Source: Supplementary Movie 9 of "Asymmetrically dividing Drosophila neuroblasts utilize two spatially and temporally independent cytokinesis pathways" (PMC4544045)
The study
The authors film asymmetrically dividing neural stem cells (neuroblasts) in dissected, living third-instar Drosophila larval brains, and test what Survivin, a chromosomal passenger complex component, and the mitotic spindle do in cell division.

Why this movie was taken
It shows the centralspindlin component Pavarotti (Pav) in a scpo mutant neuroblast; Supplementary Movie 8 is the wild-type counterpart. scpo is a temperature-sensitive survivin allele chosen to examine Survivin function from anaphase onwards. Pav::GFP is green; the spindle (microtubule) marker mCherry::Jupiter is white/grey. According to the caption, the neuroblast already has two nuclei when filming starts. The caption describes a merged movie on the left and a white Pav-only movie on the right, but the supplied frames show one panel with green and grey together. Spinning disc confocal, one frame every 28.3 s; printed clock (h:mm:ss) from 0:00:00 to 0:26:56. Scale bar 5 µm.

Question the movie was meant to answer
Where is Pav::GFP in a scpo mutant neuroblast, relative to the microtubules, and does this change over time?

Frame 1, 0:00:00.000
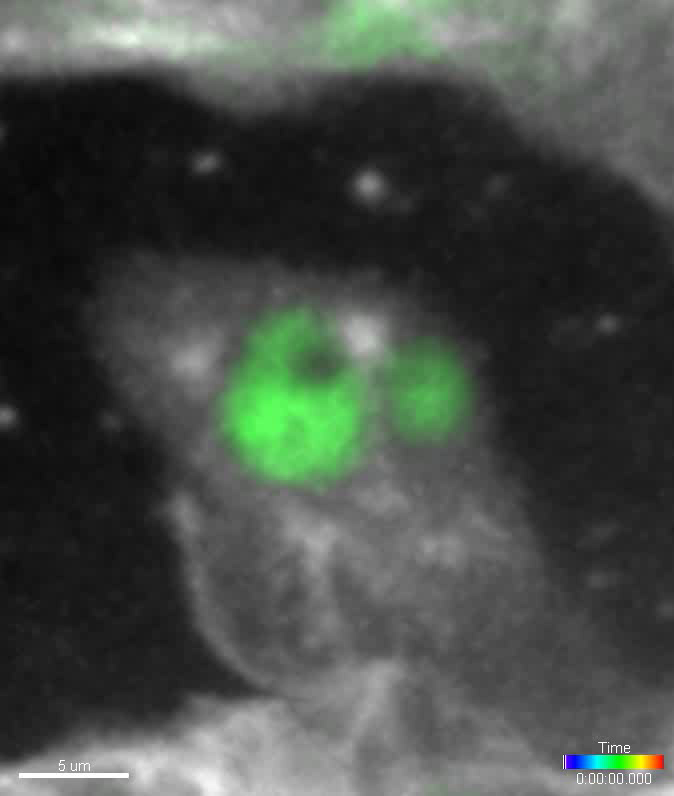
This is a neuroblast, a fly neural stem cell that normally divides asymmetrically to renew itself and bud off a small ganglion mother cell. Pavarotti is the kinesin-6 half of centralspindlin, and in other work on dividing cells it bundles antiparallel microtubules at the anaphase midzone and, with its partner Tumbleweed (RacGAP50C), helps the RhoGEF Pebble activate Rho and drive the contractile ring. Survivin belongs to the chromosomal passenger complex, whose Aurora B kinase promotes centralspindlin clustering. The movie asks where Pav goes when Survivin is compromised.

The cell is still before nuclear envelope breakdown, in interphase or early prophase: Pav::GFP is confined to two separate nuclei, one about 7–8 µm long and one about 4 µm across, and no spindle has formed. Two nuclei in one cytoplasm fit an earlier failed cytokinesis, probably a neuroblast nucleus and a would-be daughter nucleus, though that division was not filmed. Pav is more concentrated in the larger nucleus, where a pocket excluding it is probably the nucleolus. Jupiter marks two compact microtubule foci, one between the nuclei and one on the far side of the larger nucleus, most likely centrosomes already separated and ready to build a spindle. Sequestered in the nuclei, Pav has little access to these cytoplasmic microtubules.

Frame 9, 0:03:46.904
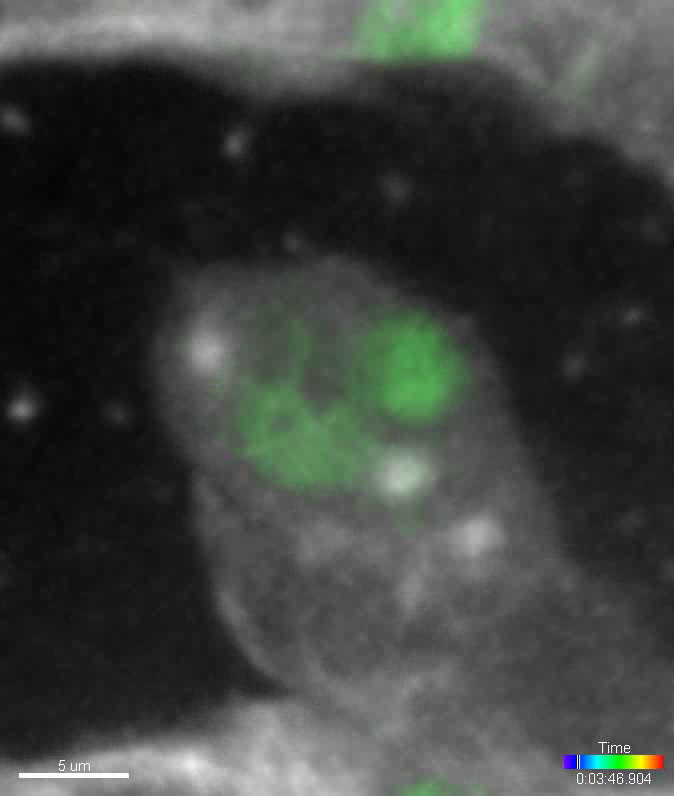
The neuroblast enters mitosis, and its larger nucleus loses its barrier before the smaller one. Over the first two to three minutes this nucleus still holds Pav, but its Pav-free pocket widens and its outline deforms, probably through chromosome condensation and microtubule forces on the envelope. By about 3:18 Pav is dimming, and within the next half minute most has left, a speed that fits nuclear envelope breakdown. The remnant is patchy, perhaps because condensed chromosomes exclude Pav. The smaller nucleus keeps its Pav, so its envelope has not yet opened; if the cytoplasm is shared, it is lagging.

Jupiter foci brighten as centrosomes mature and nucleate more microtubules. The focus between the nuclei fades, probably leaving the focal plane, while others strengthen beneath the larger nucleus and farther into the cell body. My count of two was therefore too low; extra centrosomes would fit failed cytokinesis, although the farthest may belong to a neighbour. Faint Pav now overlaps the focus beside the opening nucleus, suggesting that released Pav can reach its microtubules.

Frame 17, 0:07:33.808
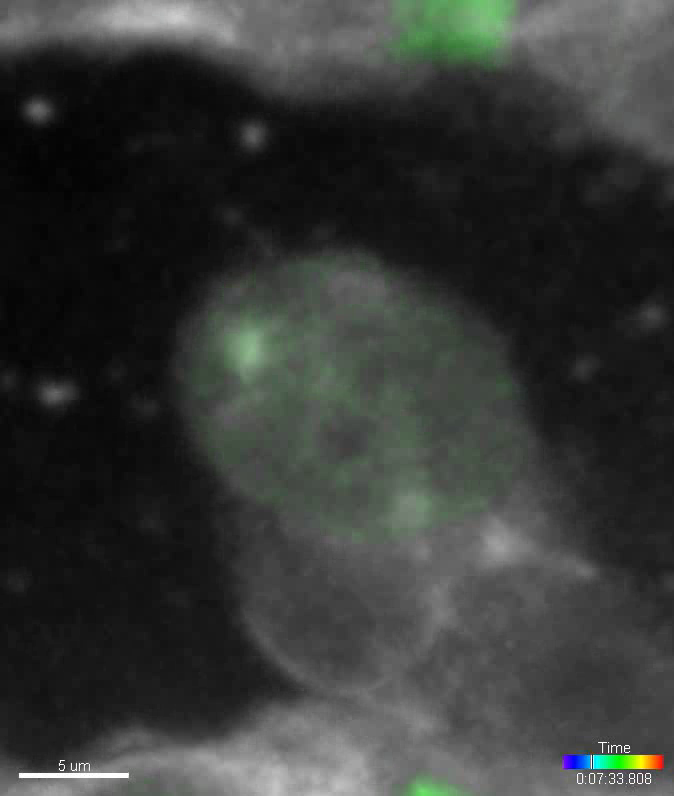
The second nucleus now opens and the cell builds a spindle in one shared cytoplasm. The smaller nucleus still holds Pav at 4:15 but has lost it by 4:43, about one minute after the larger one. Released Pav spreads throughout a single oval cell with no visible partition, strengthening the case for a true binucleate cell whose nuclei answer to common mitotic signals.

Pav concentrates at two Jupiter-rich poles about 10 µm apart, with weaker signal between them, consistent with a forming spindle. In Drosophila S2 cells metaphase Pav is normally diffuse, and removing its partner RacGAP leaves Pav collected at centrosomes in anaphase and telophase; the authors suggest that centralspindlin normally passes through the centrosome (PMC4838857). The pole signal could therefore be transit along new microtubules or a sign of altered centralspindlin, and this cell alone cannot say which. A central gap excluding Pav is probably condensed chromosomes or what remains of the nucleolar pocket. There is no midzone band, as expected before anaphase. The lower pole carries less Pav late, perhaps by leaving focus.

The third focus lies outside the Pav-filled cell, so it probably belongs to a neighbour, weakening my suggestion of extra centrosomes.

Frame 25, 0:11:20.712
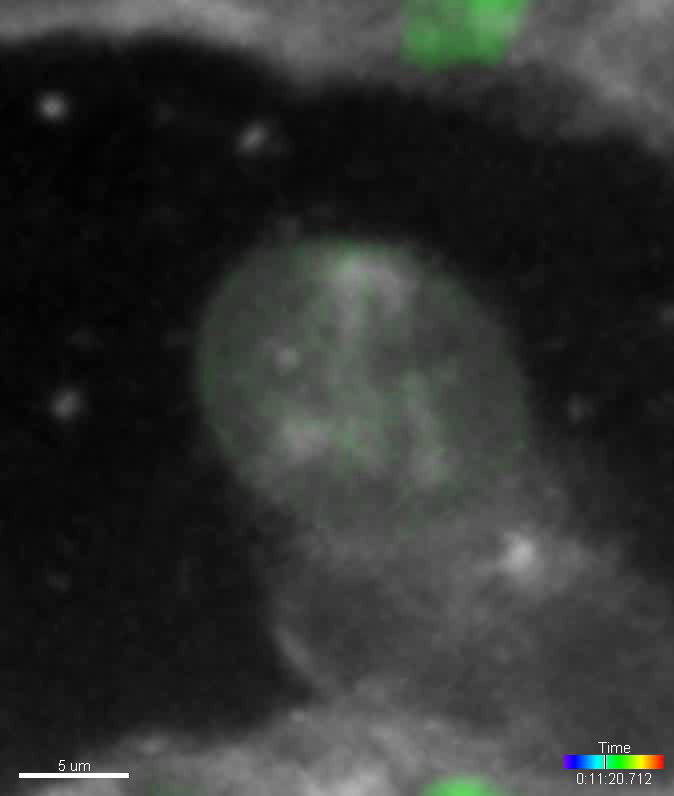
The binucleate cell is building a multipolar spindle, so my two-pole reading was incomplete. A third Jupiter-rich region has strengthened inside the cell, near the end facing away from its neighbours. By about 9:55 microtubule bundles run from it toward the two established poles. The pole on the flank away from the neighbour has moved roughly 4 µm inward, probably pulled by these shared microtubules, and by 11:20 the three poles form a triangle with sides of about 7–9 µm. A small Jupiter speck without Pav first appears near the cortex at 8:02, about 3.5 µm from this pole, comes to within about 2 µm of it and is then left behind as the pole moves in. It may be another centrosome entering the focal plane. This revives the extra-centrosome idea: failed cytokinesis would leave one cell with two sets, although the neighbour's focus still lies outside.

Pav stays strong at the inward-moving pole until about 10:52 and drops there within half a minute. It fluctuates at the pole nearest the neighbour and is weak at the new one. By 11:20 only faint signal remains along the bundles and through the cytoplasm. Pole focus shifts could contribute. No furrow or compact Pav midzone band has formed, but without clear anaphase that cannot yet be blamed on Survivin loss.

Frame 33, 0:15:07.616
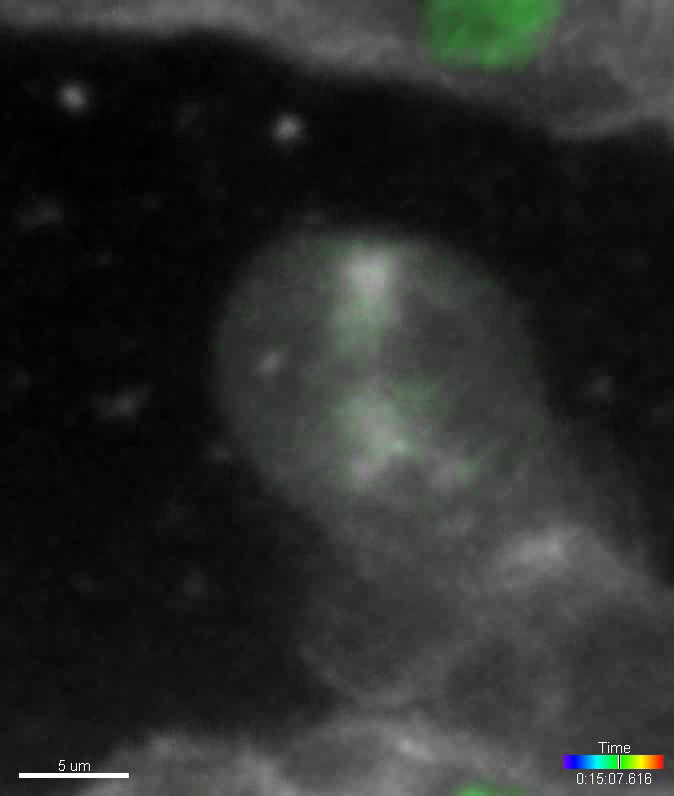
The cell is gathering its multipolar spindle toward a more bipolar one, probably by clustering extra poles. The two lower poles stop being separate bright foci, and around 13 minutes a single one appears between them, roughly in line with the strong distal pole and about 9 µm away. That switch takes about one frame, so spindle rotation or a focus change may contribute. In other fly cells with extra centrosomes, motors such as Ncd draw poles together. Clustering is incomplete: by 15:07 the lower half forks toward a second focus about 4 µm to the side, and the small Jupiter speck still has no visible spindle.

Pav now lies along both half-spindles, more on the bundles than at the distal pole tip. A band poorer in Jupiter separates the halves from about 13:42, and at 15:07 Pav is low there too; aligned chromosomes probably fill it. An anaphase midzone should show Pav enriched there. With no furrow either, the cell still looks pre-anaphase, so Pav's missing band cannot yet be called a scpo defect.

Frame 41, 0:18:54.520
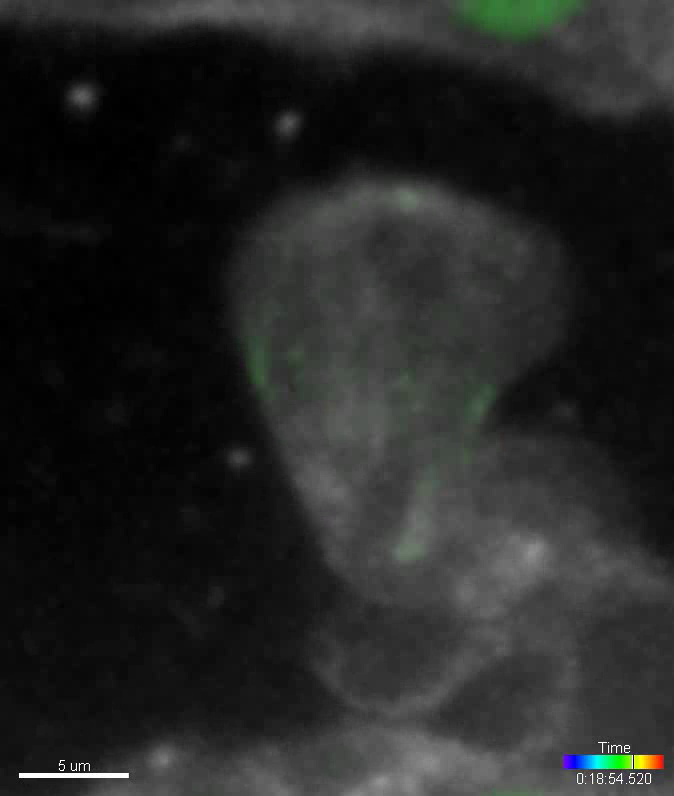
The neuroblast enters anaphase and begins cytokinesis, with Pav reaching the cortex but not building an obvious central midzone band. Between about 15:36 and 16:33 the poles move apart, and the longer spindle arm grows from about 10 to 16 µm by 18:54. The distal pole, briefly marked by Pav, flattens and fades against the cortex, while the opposite half stays forked, so pole clustering remained incomplete.

Pav largely leaves the inner spindle. From about 17:00 it accumulates on one flank, then on both, and by 18:54 it forms two patches facing each other, probably a ring seen in section. The ring sits toward the narrowing end, and the cell becomes pear-shaped, indenting clearly only on the flank next to its neighbour. Other work places Pav at the neuroblast furrow through peripheral astral microtubules (PMC10238489), the likeliest route here too.

Interior bundles run between the poles, yet carry only scattered Pav, plus a streak near one lower pole. This order alone is not a scpo defect: in the wild-type movie of the same study Pav also builds up on the flanks first while the inner spindle holds little. What differs by now is progress, because the wild-type neck is closing about two and a half minutes after anaphase begins, whereas this furrow is still about 11 µm wide.

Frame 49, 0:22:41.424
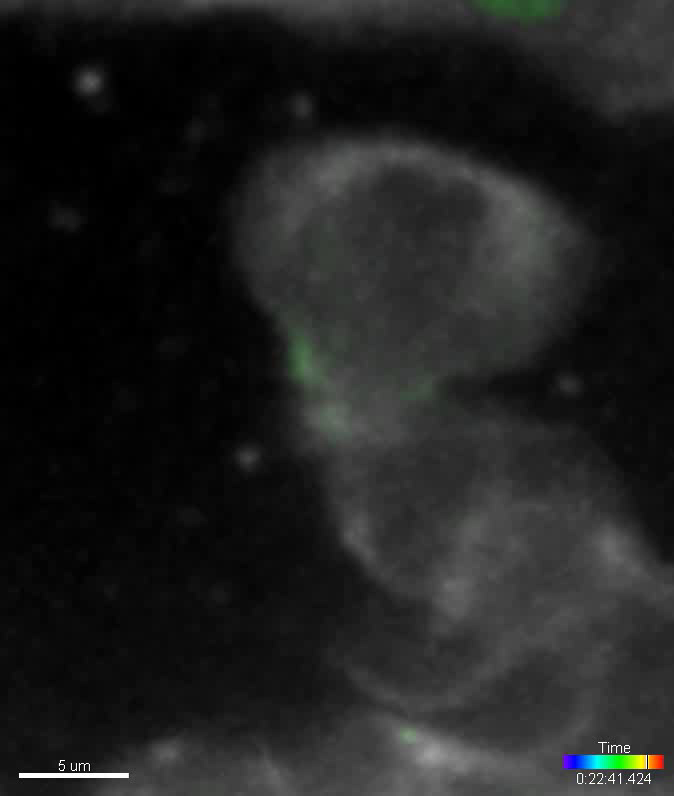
The neuroblast's furrow constricts, and Pav now reaches microtubules across the neck, though unevenly. The facing Pav patches close from about 10 to 5 µm apart in under four minutes, so the ring must be contracting. The furrow cuts deepest next to the neighbour, reaching about 6 µm at 20:48, after which this notch stops deepening and begins to shallow; the opposite flank indents only later.

As the neck narrows, Jupiter-labelled bundles are gathered together, and from about 19:51 a broad, weak Pav haze overlaps them. My earlier "no central band" therefore holds only for early anaphase: Pav can still join a late midzone, probably helped by the furrow compacting the bundles. At 20:19 Pav also concentrates with Jupiter in one spot on the flank away from the neighbour, and this spot persists while the haze thins. Pav therefore gathers at one side of the neck and not in a central, midbody-like focus. Poor clustering with reduced Survivin could explain this, as could focus or multipolar geometry.

Meanwhile the distal pole loses its Pav, while a speck at one lower pole lingers. Jupiter-free areas widen in the large lobe and, from about 19:51, appear in the small one. They are probably two re-forming nuclei, still without Pav, which suggests that chromosomes reached both lobes. The neck remains open.

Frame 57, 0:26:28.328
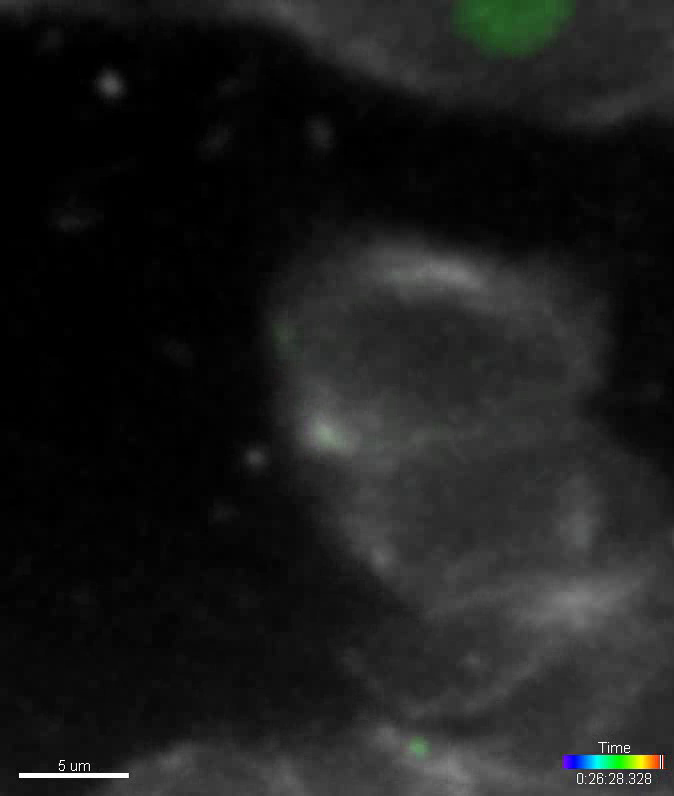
The neuroblast's division reaches an ambiguous end, with Pav and microtubules held at one side of the neck. The flank patch facing away from the neighbour fades, while the spot below it on the same side, already marked by Pav since about 20:19, tightens into a small focus by about 26:00. Jupiter there strengthens even as the field bleaches, so microtubules are probably still being packed together; its Pav dips near 25:00 and recovers by 25:32. The other patch draws out into a thin line between the lobes from 24:06, reaching almost 9 µm from the focus by about 25:30, and then dims.

One-sided ingression could explain this, the furrow sweeping across from the neighbour's side and packing the remaining bundles against the opposite cortex. Yet the neighbour-side notch opens outward, from about 5 to 1 µm deep, as the large lobe flattens onto the smaller. That may be daughters pressing together along the faint Pav line, or the furrow relaxing. In another scpo neuroblast of this study the furrow regresses and the lobes merge about seven minutes after its deepest point. Without a membrane label, completion and regression cannot be separated here.

Jupiter brightens at the large lobe's far cortex, probably around a centrosome. Its presumed nucleus still lacks Pav, unlike the Pav-filled nucleus in a nearby cell, so Pav has not yet visibly been reimported.

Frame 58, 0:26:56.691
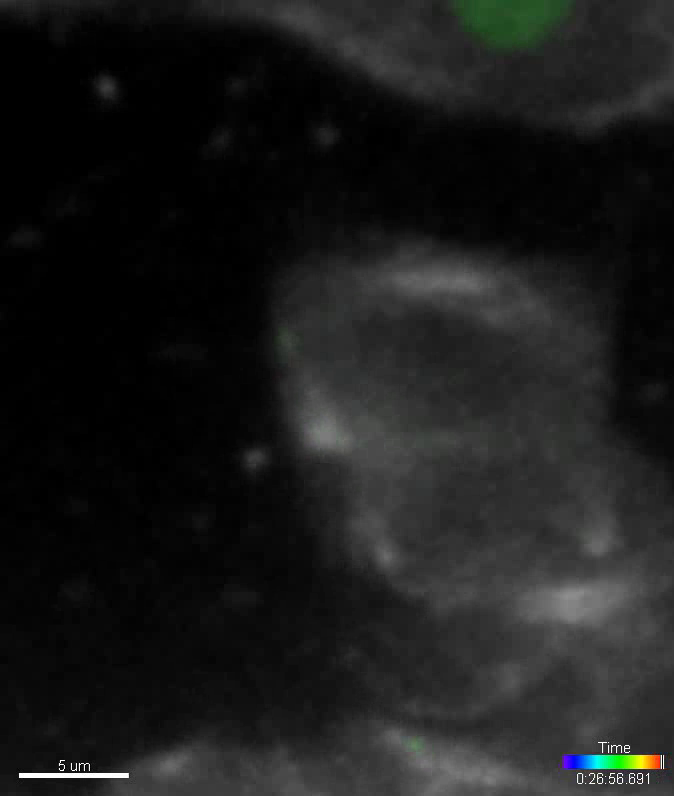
The neuroblast ends the movie with its division unresolved, and this last half-minute leans slightly toward furrow relaxation. The neighbour-side notch is almost gone and that flank is nearly straight, while the opposite side stays indented beside the Jupiter-rich focus. Only a faint line crosses between the lobes, so a shared cytoplasm is possible but not shown.

Pav at the off-centre focus falls by more than half in one frame while its microtubules persist. A faint Pav patch higher on the same flank holds steady, so this is not a general loss of signal, but a local focus shift or noise may explain it rather than Pav release. The large lobe's presumed nucleus still lacks Pav.

The smaller lobe contains two Jupiter foci about 10 µm apart, probably the two incompletely clustered poles, which have moved apart over the last two minutes. That would give it an extra centrosome.

Overall, Pav moved from nuclei to poles and bundles, then cortex, and only late and unevenly to neck microtubules. Cortex first is also the wild-type order; the slow furrow and the missing compact bundle are what differ. This fits weakened centralspindlin clustering with impaired Survivin, although the multipolar spindle remains a confounder.

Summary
Pav is kept in the nuclei until mitosis releases it to microtubules; later, centralspindlin normally links the anaphase spindle to the contractile ring. This binucleate neuroblast, probably the product of an earlier failed cytokinesis, starts with Pav in both nuclei. The larger nucleus releases Pav at about 3:18–3:46 and the smaller by 4:43, and Pav then spreads through one cytoplasm and joins two spindle poles (7:33). A third pole strengthens by about 9:55. The cell partly gathers its poles, and by 15:07 Pav lies along both half-spindles, one of them still forked.

Anaphase begins at about 15:36–16:33. From about 17:00 Pav accumulates at the cortex, forming facing patches by 18:54, with little on the central spindle. The furrow constricts, deepest at 20:48. A weak Pav haze overlaps the neck microtubules from 19:51, and from 20:19 a Pav and microtubule spot sits on the flank away from the neighbour, tightening into a focus by about 26:00. Jupiter-free areas, probably nuclei, form in both lobes. By 26:56 the focus has lost much of its Pav and the neighbour-side notch is almost gone, so completion is not shown.

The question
The movie answers this largely. Pav's location clearly changes: nuclei, separate from microtubules (0:00); cytoplasm and poles (7:33); spindle bundles (15:07); furrow cortex, with little central-spindle Pav (18:54); neck microtubules, weakly from 19:51 and then mainly at one side (20:19 to 26:28). At 26:56 those microtubules persist with little Pav. In the wild-type movie Pav also reaches the flanks before it is strong at the midzone, so cortex-first is not the defect. There, however, Pav forms a bright ring that closes around one compact microtubule bundle within about four minutes of anaphase and stays beside it. Here, four minutes after anaphase, the neck is still about 8 µm wide, and I saw no central, lasting Pav band. So Pav still reaches cortex and microtubules, but its gathering into a compact midzone is weak. Blaming reduced Survivin needs more cells, because the multipolar spindle, focus and faint late signal are confounders.

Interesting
First, the two nuclei open about one minute apart, though their cytoplasm appears shared soon afterwards. Nuclear size, import or centrosome proximity could set local timing. I am fairly sure of the delay, not its cause. A lamin marker and a cyclin B reporter in many binucleate cells would test this.

Second, the cell partly merges a multipolar spindle, and the smaller lobe ends with two Jupiter foci about 10 µm apart. It may inherit an extra centrosome, making errors self-propagating. Confidence is moderate; a centriole marker with a histone label, plus Ncd depletion, would test inheritance and clustering.

Third, the furrow ingresses about 6 µm on the neighbour's side, then opens there from about 21 minutes while Pav and microtubules stay packed at the opposite flank. Peripheral microtubules or polarity cues may start furrowing that a weak midzone cannot stabilise; another scpo cell in this study regresses fully. Confidence is high that the notch opens, low that this is regression, since daughters pressing together would look alike. Membrane and myosin markers in full 3D, longer filming, and polarity or spindle disruption would test this.

